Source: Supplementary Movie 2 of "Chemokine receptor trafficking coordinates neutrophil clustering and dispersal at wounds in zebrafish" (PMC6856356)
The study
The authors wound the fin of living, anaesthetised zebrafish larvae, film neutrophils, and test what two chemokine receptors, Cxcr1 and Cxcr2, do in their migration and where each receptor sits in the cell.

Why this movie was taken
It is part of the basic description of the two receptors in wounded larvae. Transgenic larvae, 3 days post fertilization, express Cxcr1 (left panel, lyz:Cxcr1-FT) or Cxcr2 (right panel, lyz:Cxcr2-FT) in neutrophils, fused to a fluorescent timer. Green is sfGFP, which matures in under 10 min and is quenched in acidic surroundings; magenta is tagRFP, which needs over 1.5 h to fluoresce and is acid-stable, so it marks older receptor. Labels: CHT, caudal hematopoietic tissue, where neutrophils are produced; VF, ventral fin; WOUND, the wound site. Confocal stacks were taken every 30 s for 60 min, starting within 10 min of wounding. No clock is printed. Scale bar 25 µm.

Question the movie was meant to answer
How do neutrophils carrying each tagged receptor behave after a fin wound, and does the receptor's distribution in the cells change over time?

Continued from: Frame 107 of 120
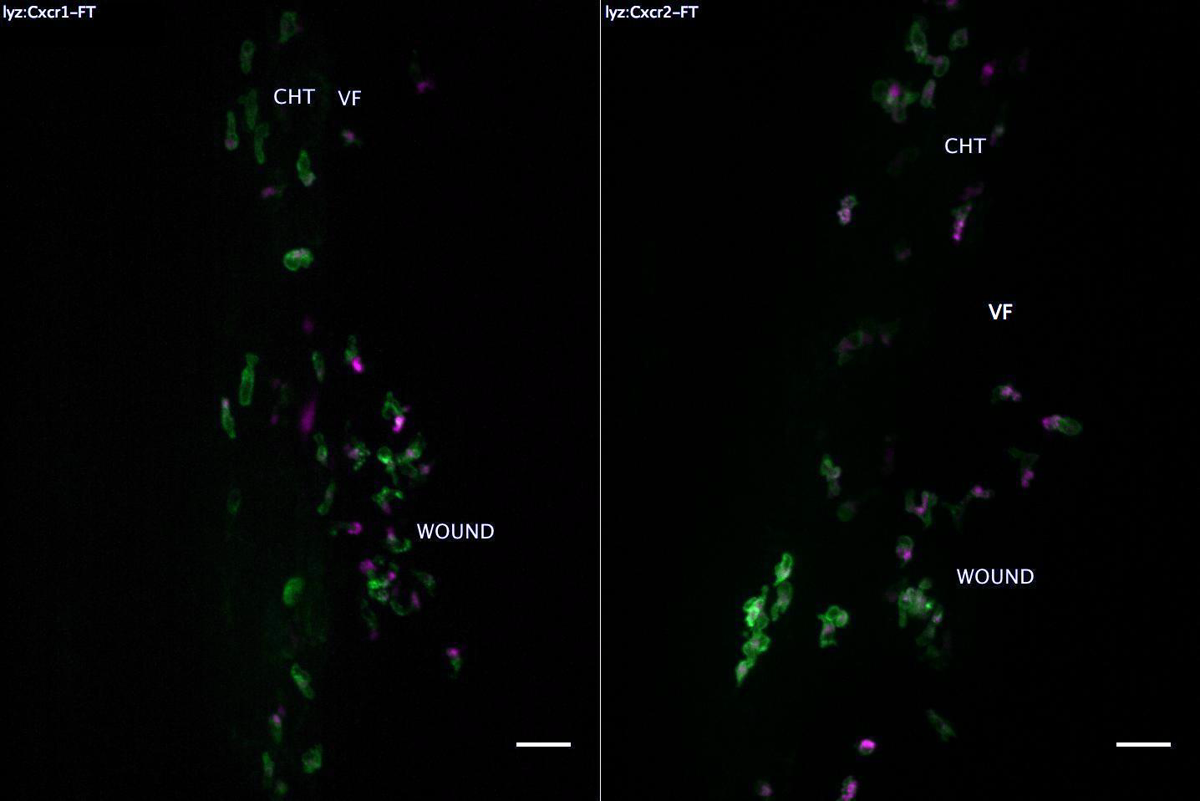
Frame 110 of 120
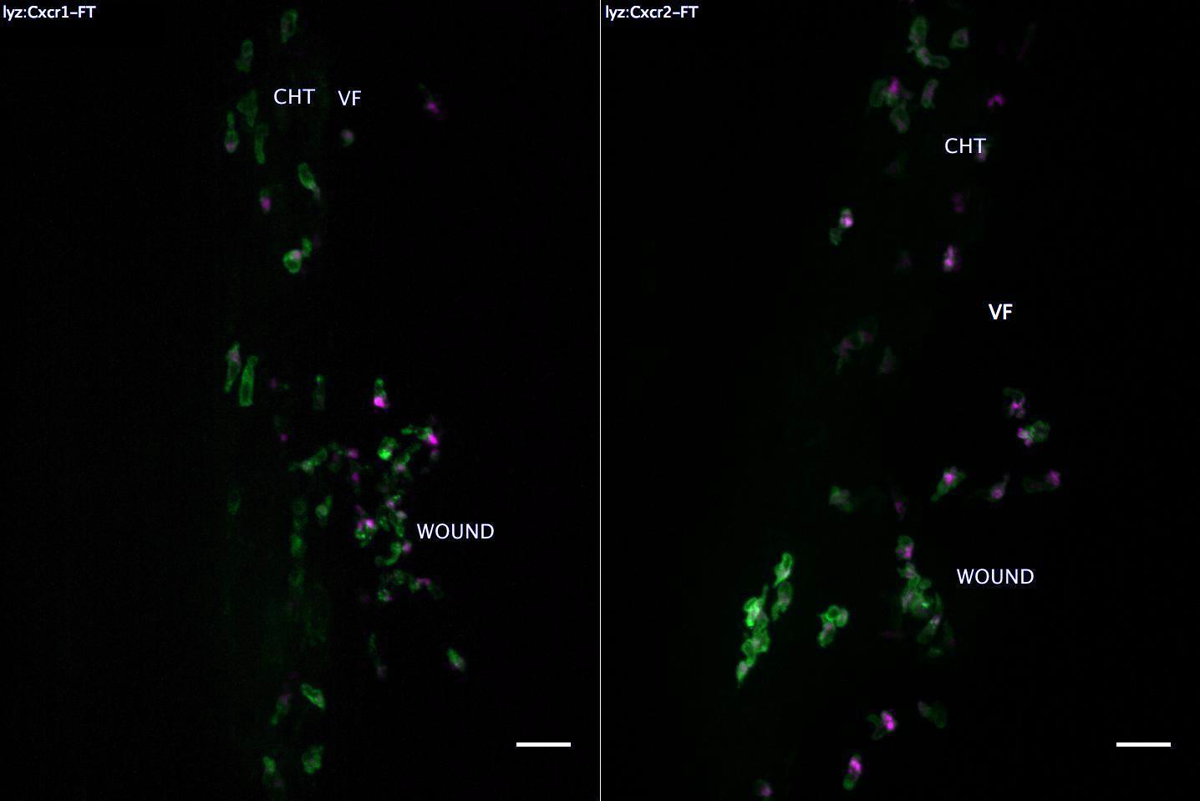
Neutrophils approach the wound from a distance while cells already there move off, so long-range recruitment and local retention seem separable. Two Cxcr2-FT neutrophils advance roughly 7 and 15 µm toward the wound from along the fin, and another approaches from the opposite side. Three others just above the wound cluster stream about 9-17 µm outward, tagRFP pools leading in some. A shared cue or neighbour-following could align them, though neither is visible.

The lower Cxcr1-FT group unravels into a broken chain along the wound. One tagRFP-rich runner advances steadily, about 20 µm in 90 s, while the other meets the upper cells and stretches outward past them. Inside the hematopoietic tissue, a Cxcr1-FT cell crawls about 23 µm away from the wound's level, so mobilisation is not always wound-directed.

A row of faint sfGFP patches appears along that tissue within 30 s, probably circulating cells, or one sampled at successive depths. Cxcr1-FT cells in the unravelled chain show sfGFP clumps; Cxcr2-FT crawlers keep outlines.

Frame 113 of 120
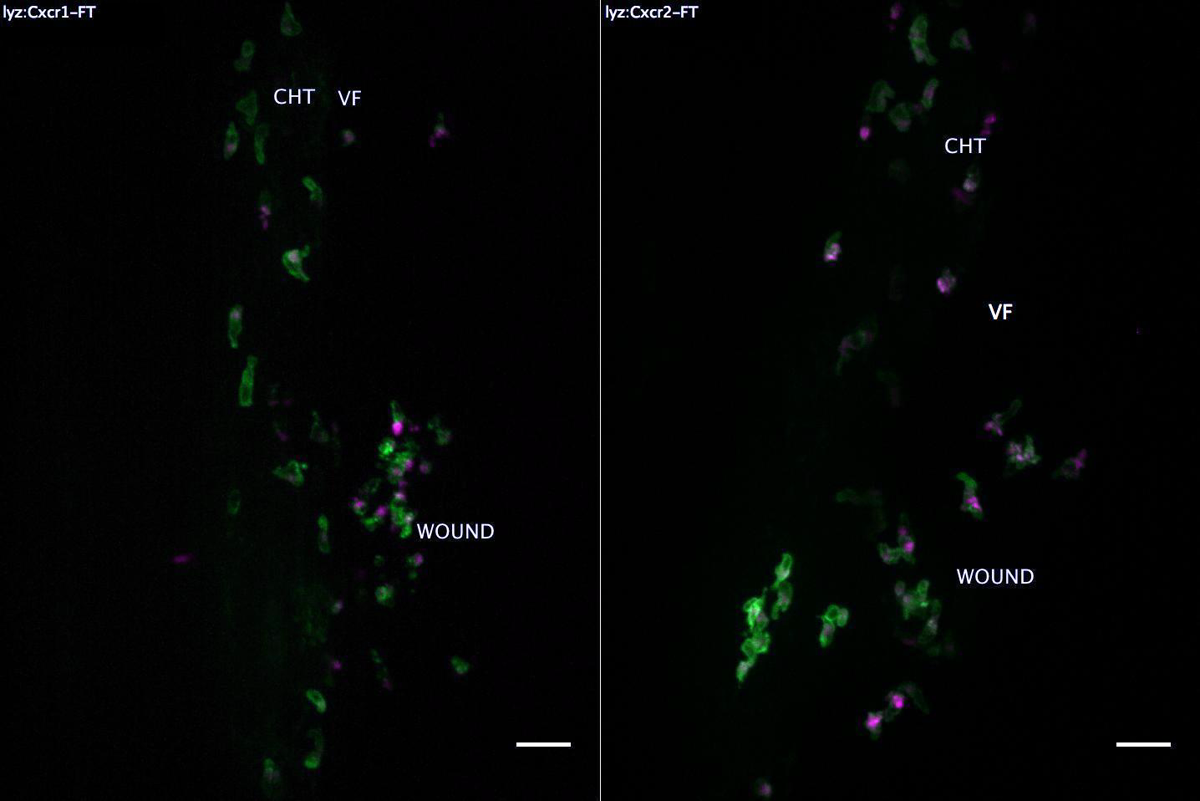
Neutrophils at the wound again draw together while some supply reverses, so recruitment and local gathering still fluctuate independently nearly an hour after wounding. Within about a minute, tagRFP-bearing Cxcr1-FT cells between the tissue and the wound are pulled into the upper group, which tightens as a fin runner advances about 13 µm into it. The rounded Cxcr1-FT cell is left standing almost alone below, still in its place. Another cell backs roughly 10 µm into the hematopoietic tissue.

In the Cxcr2-FT fin, the outward stream breaks up: one cell turns back toward the wound, another meets two inward-moving cells, and a third continues outward. This weakens the idea of a shared cue aligning them. On the opposite side, one cell covers about 24 µm and gathers with two others before reaching the wound cluster, perhaps through short-range attraction.

The row of sfGFP patches vanishes within 30 s, supporting circulating cells. A Cxcr1-FT runner's tagRFP dims within a minute, too fast for likely receptor degradation, so it probably left the imaged depth. Cxcr1-FT wound cells keep clumped sfGFP, and Cxcr2-FT cells keep outlines.

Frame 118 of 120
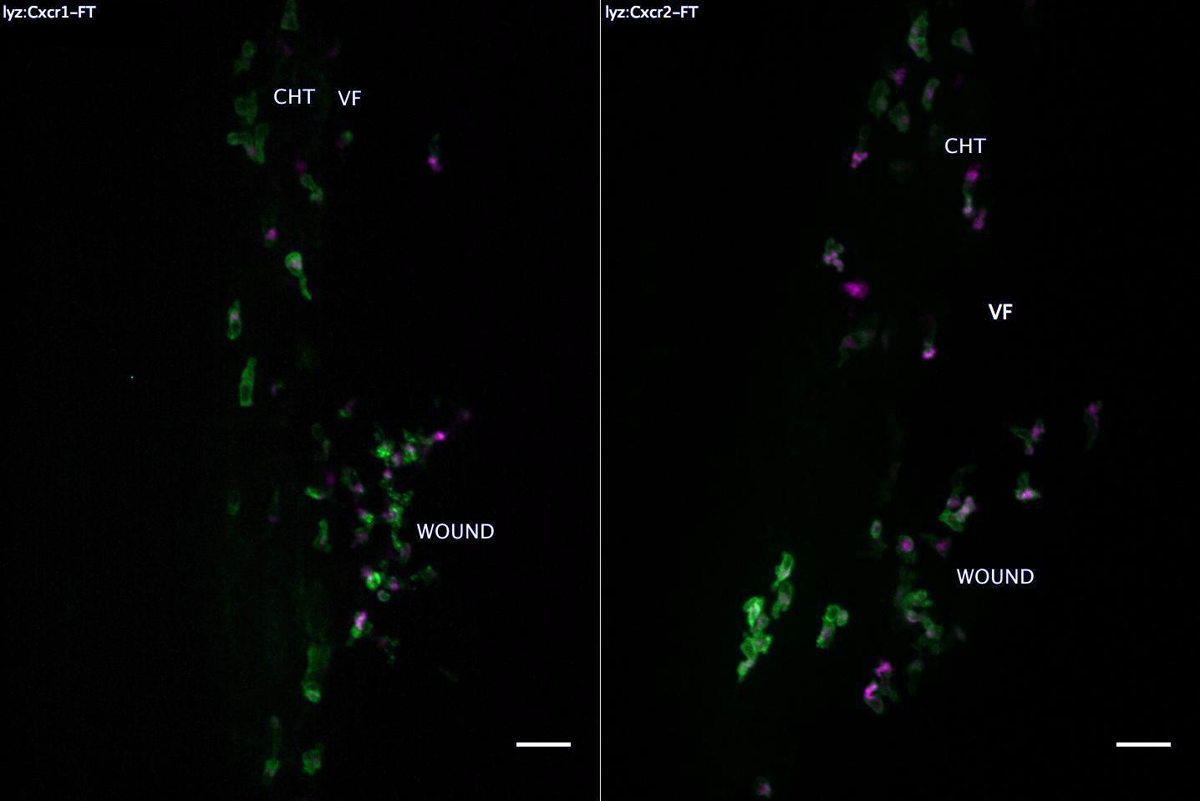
Neutrophils at the wound shift again from one gathering point to another, and recruitment continues to the end of filming. The upper Cxcr1-FT group opens within about a minute into a chain reaching down the wound. Meanwhile the lower group compacts again beside the rounded cell, as a cell from the tissue's edge crawls about 20 µm into it and a tagRFP-rich cell follows, covering about 23 µm. Cells come and go within minutes, but this site keeps attracting them, so a lasting source there is likely even though each gathering is brief. Another tagRFP-rich cell slips outward and then stalls at the upper group's margin.

In the Cxcr2-FT fin, one cell accelerates over about 32 µm toward the wound's level, tagRFP leading and sfGFP trailing. Nearer the wound, one neighbour goes about 17 µm inward while the persistent outward mover goes about 26 µm away, so these cells probably follow different cues, or one is wandering. Two tagRFP-rich cells on the opposite side touch, and their pools separate into several spots, probably vesicles redistributing as they deform.

Cxcr1-FT sfGFP remains in clumps and puncta in wound cells, stretched or not, which favours internalised receptor; Cxcr2-FT rims are dim but persist.

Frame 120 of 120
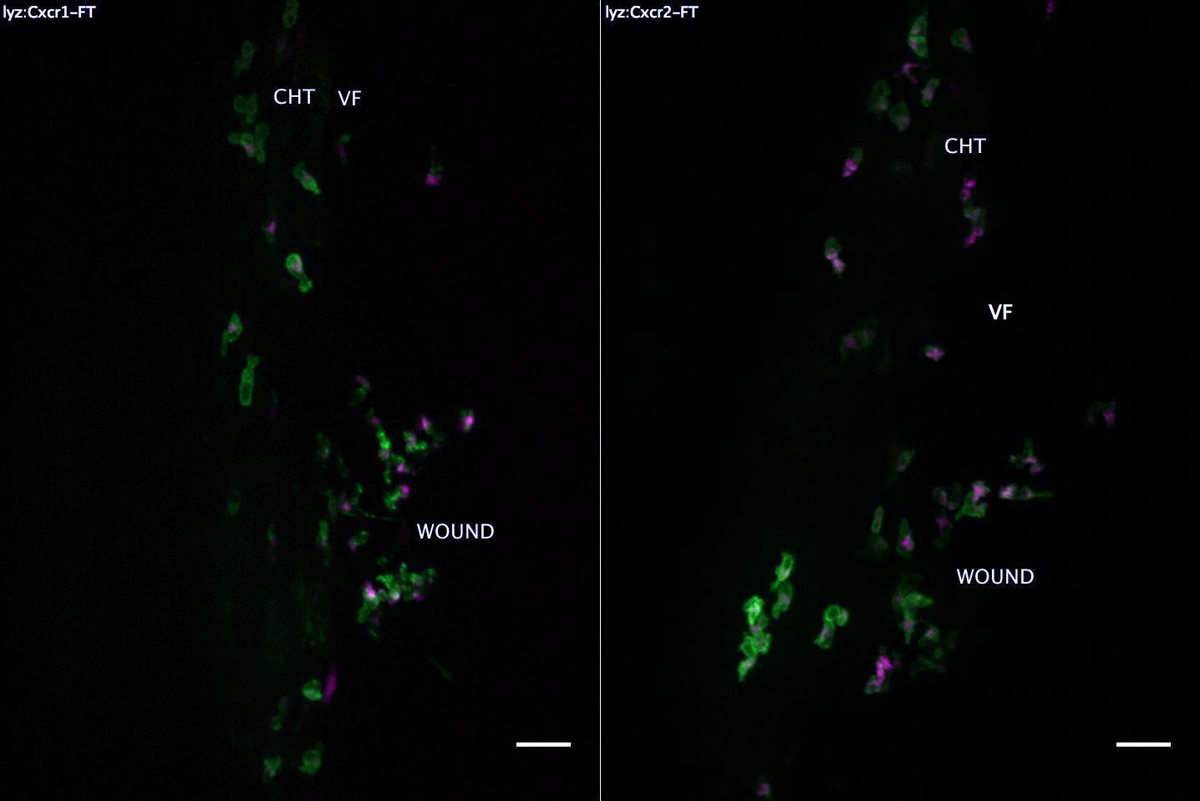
Neutrophils at the wound end the hour still regrouping, so recruitment outlasts any single cluster. The Cxcr1-FT chain breaks near its middle: cells close to the break contract into the lower group, a tagRFP-rich cell crawls about 15 µm into it, and the upper cells stay loosely linked. A cell on the tissue side bears a thin sfGFP process roughly 20 µm long, perhaps a retraction fibre, so its receptor extends along the membrane.

The fast Cxcr2-FT fin cell stalls, shortens its sfGFP tail and rounds up, so its run was brief. Nearer the wound, one cell stretches inward, tagRFP leading and sfGFP trailing, while the persistent outward mover goes about 6 µm farther. TagRFP-only patches come and go within 30 s in both lines, fitting circulating cells.

At the end, the receptors differ in distribution. Cxcr1-FT wound cells hold sfGFP in clumps and puncta, while those still in the hematopoietic tissue keep even rims, so Cxcr1 has probably been internalised into non-acidic vesicles, with some left on the membrane. Cxcr2-FT wound cells keep dim but traceable outlines, so any internalisation there is slighter.

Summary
Neutrophils made in the caudal hematopoietic tissue are recruited to a fin wound, where they gather, separate and regroup. Wound attractants probably guide them through receptors including Cxcr1 and Cxcr2, but no ligand is visible here. At the start of filming (under 10 min after wounding), one Cxcr1-FT cell lies in the fin by the wound, and several Cxcr2-FT cells are already near it. Cells begin converging within 4 min. By 23 min (frame 47) both lines have a compact wound cluster, and cells are crossing the fin. Clusters then loosen and re-form: at 44.5 min (frame 90) Cxcr1-FT cells form a chain between two gathering points, at 51.5 min (frame 104) they are spread out, and by 59.5 min (frame 120) they have regrouped. Through this, one rounded Cxcr1-FT cell stays within about 5 µm of the same spot for nearly half an hour (frames 58-113), and the lower group keeps re-forming around it. The Cxcr2-FT cluster also splits and rejoins, and ends looser. Recruitment continues while some cells pause, reverse or move outward. Much of the hematopoietic pool stays in place, including the very bright Cxcr2-FT group.

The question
Largely answered. Neutrophils of both lines migrate to the wound and cluster reversibly; with one larva per line, no reliable difference in migration emerges. Receptor distribution does differ. Cxcr1-FT cells in the tissue keep even sfGFP rims, whereas those in the fin carry clumps and puncta: their fine-scale sfGFP contrast is about 20-25% higher, in nearly every frame that could be compared, and the difference remains after allowing for brightness, size and shape. It is present in the first fin cells and does not grow over the hour, so it goes with entering the fin rather than with time spent there. Cxcr2-FT fin cells differ little from tissue cells on the same measure and keep traceable rims. Cxcr1 is therefore probably internalised at the wound into vesicles not yet acidic, while Cxcr2 is mostly kept at the surface. In the study's other movies, Cxcr1-FT wound cells are punctate when Cxcl8b is knocked down but smooth when Cxcl8a is, which points to Cxcl8a as the driver. No membrane marker proves internalisation here. TagRFP matures too slowly to report receptor made during filming, and its general fading, in resting cells too, is probably bleaching.

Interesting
1. Gatherings last only minutes, yet the lower Cxcr1-FT one returns to the same rounded, immobile cell (frames 49-120). In other zebrafish wounds, a pioneer neutrophil rounds up and becomes a swarm centre (PMC8298094), and clustering neutrophils make LTB4 (PMC7372224). I am confident of the position, not of the cause; damaged tissue there could be the attractant. Test: add death and calcium reporters, and block LTB4 synthesis or ablate that cell.

2. TagRFP often leads while sfGFP trails, in both inward and outward movers. Old receptor may sit in a vesicle pool near the centrosome, which in zebrafish leukocytes moves between the front and back of the nucleus (PMC4197085). I am moderately sure of the offset, since sequential exposure could exaggerate it. Test: image both channels simultaneously with lysosome and centrosome markers.

3. Elongated Cxcr1-FT cells with little tagRFP hold their places in the hematopoietic tissue (frames 1-120), while many fin cells are tagRFP-rich. Low tagRFP could mark younger cells that started expressing recently and are not yet ready to leave; weaker tagRFP brightness or receptor turnover are alternatives. This is tentative. Test: photoconvert them, follow them for longer, and compare their sfGFP/tagRFP ratio with a maturity marker.

